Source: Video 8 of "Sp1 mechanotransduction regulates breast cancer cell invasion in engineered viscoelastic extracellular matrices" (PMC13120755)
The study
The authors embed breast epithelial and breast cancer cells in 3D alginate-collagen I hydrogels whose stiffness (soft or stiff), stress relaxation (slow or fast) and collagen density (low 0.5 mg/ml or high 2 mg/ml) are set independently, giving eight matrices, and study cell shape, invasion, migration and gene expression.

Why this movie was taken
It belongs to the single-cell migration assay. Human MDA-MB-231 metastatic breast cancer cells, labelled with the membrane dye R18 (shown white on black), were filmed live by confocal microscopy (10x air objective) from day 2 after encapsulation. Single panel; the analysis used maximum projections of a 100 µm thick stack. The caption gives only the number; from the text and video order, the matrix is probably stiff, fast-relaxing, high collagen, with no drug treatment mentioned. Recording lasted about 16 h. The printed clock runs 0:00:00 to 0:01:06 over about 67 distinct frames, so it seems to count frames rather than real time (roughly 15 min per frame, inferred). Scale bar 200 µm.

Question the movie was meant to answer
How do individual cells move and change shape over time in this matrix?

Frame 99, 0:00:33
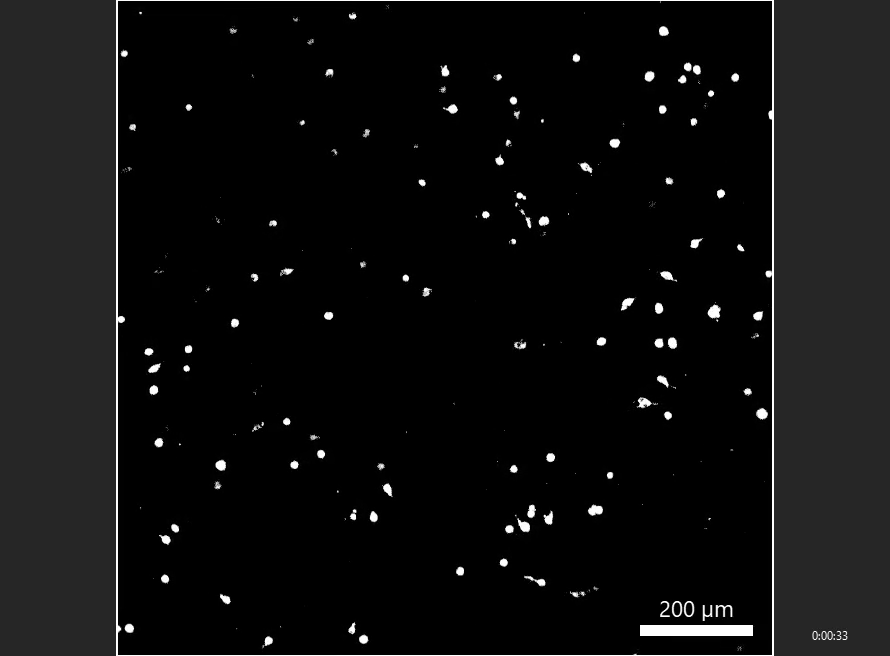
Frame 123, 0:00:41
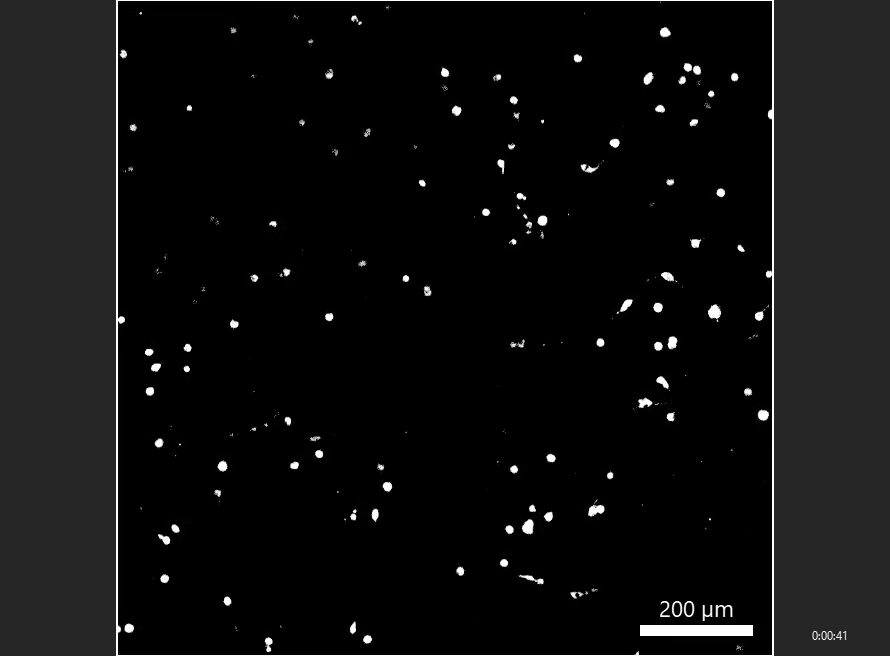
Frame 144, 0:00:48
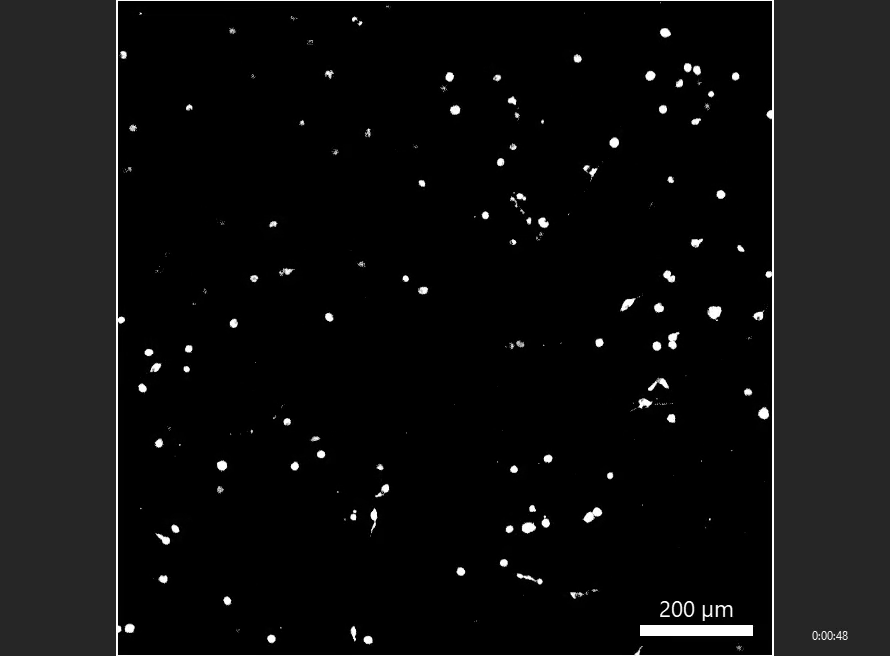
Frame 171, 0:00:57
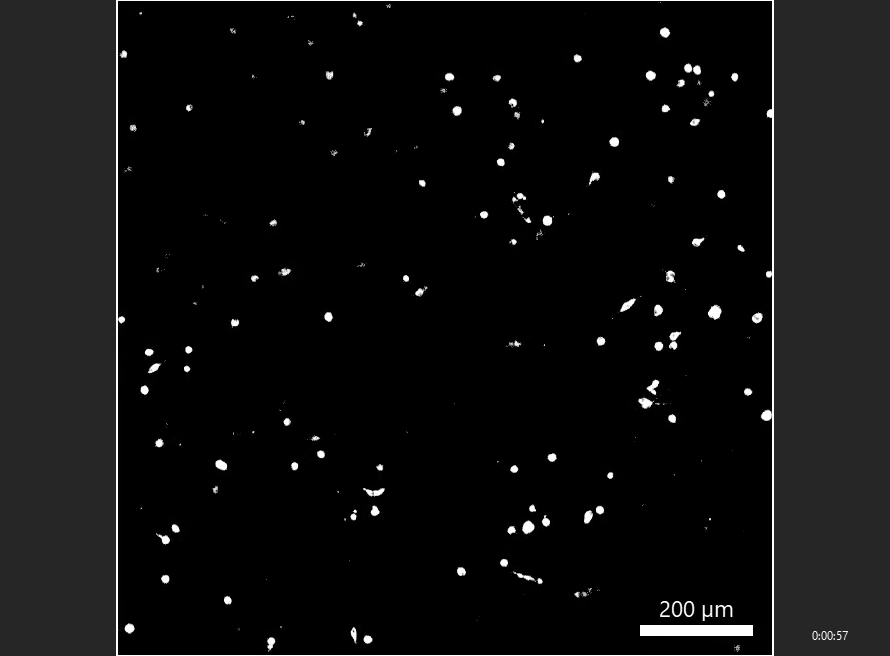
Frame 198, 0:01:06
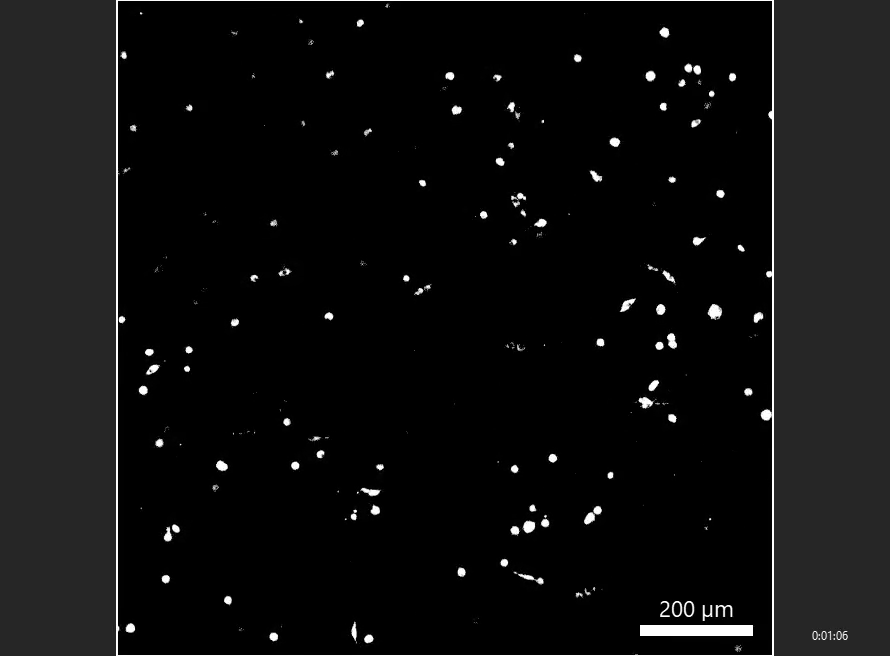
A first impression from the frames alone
Two neighbouring cells become one larger body and do not separate: possible cell-in-cell entry, fusion or stacking in depth. Until about frame 107 the cluster shows five bodies. By frames 113-119 the small middle cell is no longer distinct, and the large body below it has gained a bulge on that side. The bulge smooths into one large oval by about frames 141-144, and four bodies remain to the end. The pair stays merged for over 20 clock units (about 6 h, inferred), unlike the right-hand touching pair, which overlaps and separates again. The earlier notes treated this region only as processes coming and going. Engulfment, fusion and tight compaction would all remove a cell from the count without death; a cell sliding above or below its neighbour would look the same in a projection.

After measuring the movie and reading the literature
Two cancer cells become one rounder, larger body
In one case, a small round breast cancer cell in a gel left one neighbour, joined a larger one, and the two rounded into a single larger outline that did not split again before the recording ended; whether one swallowed the other, they fused, or they only packed together cannot be seen in this flattened, saturated movie.

The deciding tests cannot be run here: the movie is a saturated maximum projection with one membrane dye, so no inner boundary, nucleus or depth can be read. What follows is one event.

A small round MDA-MB-231 cell, about 13 µm across, sits between a smaller top cell and a large neighbour. For some nine images the large cell holds out a process beside it, while the small cell leans against the top cell. Then, within one acquisition interval (frames 105 to 108), the small cell lets go of the top cell and becomes continuous with the large one. The top cell is unchanged. The joined body is first pear-shaped, then bulged, then an oval whose long axis turns, and finally nearly round. It does not split in the remaining 31 images.

The first reader's description therefore holds. Neighbours keep their size, and total thresholded area falls while this body grows. Six other large cells changed area by no more than 8%, against 28% here. Against this, one of those six raised its inscribed radius by the same 10%, and at least one of the 52 tracked entries grew in area more than the target (maximum 40%). Growth alone is not proof.

Shape is more telling. One unchanged cell sliding over another should give about 14.4 by 10.1 px at this area; the body measured 13.0 by 11.3 px. Simple rigid stacking is disfavoured, but real cells deform. The final area (113 px) is near that of a sphere holding both volumes (about 110 px), which compaction, engulfment and fusion would all give.

I favour a compact doublet (about 50%), because packing needs no special mechanism and the turning oval suits two bodies rolling together. Engulfment, perhaps of a dying cell, is about 25%; passive overlap or exit from the stack about 17%; fusion about 7%.

The rounding is uncommon here: 1 of 58 close-pair entries in six movies, by criteria tuned on the event. Lasting joining is not unique: another pair, in Video 4, stayed joined for 15 images without rounding.

The source paper uses these recordings for speed, displacement and protrusions; the passages, Figs 2 and 3 and the supplementary text do not mention merging. The nearest paper opened shows MDA-MB-231 engulfing epithelial cells in 3D; others show engineered or senescent breast cancer cells engulfing like neighbours. At best this is a new instance of a known kind.

The original unsaturated z-stack at frames 105-150 would show two outlines, one inside the other, or one alone. Two-colour cells with nuclear labels would separate engulfment from fusion.

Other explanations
1. Engulfment or cell-in-cell entry, including uptake of a dying cell: about 25%. For: a process extended near the smaller cell beforehand, quick joining, slow rounding, persistence. Against: no inner membrane, vacuole or nucleus visible; the process points beside the small cell, not at it; the small cell had a tail towards the large one at frame 105, so it may have moved itself.
2. Passive overlap in depth, or the small cell leaving the imaged depth, with unrelated change in the large cell: about 17%. Against: rigid two-disc overlap at area 113 gives about 14.4 by 10.1 px and no rise in inscribed radius; observed 13.0 by 11.3 px and +10%. For: cells are not rigid, and one of six large control cells raised its inscribed radius by 10% and one tracked object grew in area by 40% without any claim of joining, so spontaneous shape change is possible.
3. Membrane fusion: about 7%. Same outline evidence as engulfment; no content-mixing evidence; reported as rare.
4. Thresholding, drift, splice or bleaching artefact: about 1% for the joining itself. Neighbours are stable and total thresholded area falls while this body grows.

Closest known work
- Nearest opened: PMC4221723 (matching passages). MDA-MB-231 in 3D time-lapse surround and engulf MDCK epithelial cells and take up their debris. Same cell line as the engulfing cell and 3D; differs in prey type, scale and two-colour labels.
- PMC3409234 (passages): LIP-expressing MDA-MB-468 cells engulf live neighbours over hours, sometimes releasing them. Same homotypic one-to-one form; differs in line and forced expression.
- PMC9632905 (passages): doxorubicin-senescent MCF-7 cannibalise neighbours over hours. Differs in line and drug.
- PMC5505699 (keyword search found no MDA-MB-231; abstract): mitosis-driven entosis.
- PMC8198754 and PMC6406489 (abstracts only): MDA-MB-231 fuse with mesenchymal stem cells; in vivo under 0.5% of tumour cells.
- PMC10418304 (abstract only): homotypic entosis in breast tumour tissue.
Left as new: only one unresolved joining of two untreated MDA-MB-231 cells in alginate-collagen. Nine searches returned no paper showing exactly that, which is weak evidence of absence.

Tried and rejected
- First area script gave no output; rerun with bounding boxes.
- The direct merge detector missed the target because the middle cell had first touched the top cell. It fails its positive control, so its absences do not count; its one lasting joining in Video 4 is reported because it goes against uniqueness.
- The before/after detector found the target, but its criteria (area +12%, radius +4%, solidity >0.95) were set knowing the target. 1 of 58 describes rarity and is not a significance test; most other pairs are in other matrices.
- Inscribed-radius growth as stand-alone proof: rejected, since one of six large controls showed the same 10% rise.
- Brightness as a test of summed dye: dropped, display saturated. Looking for an inner seam failed: core minima mostly 241-250 with isolated dips (225, 227).
- Volume conservation does not separate compaction, engulfment and fusion.

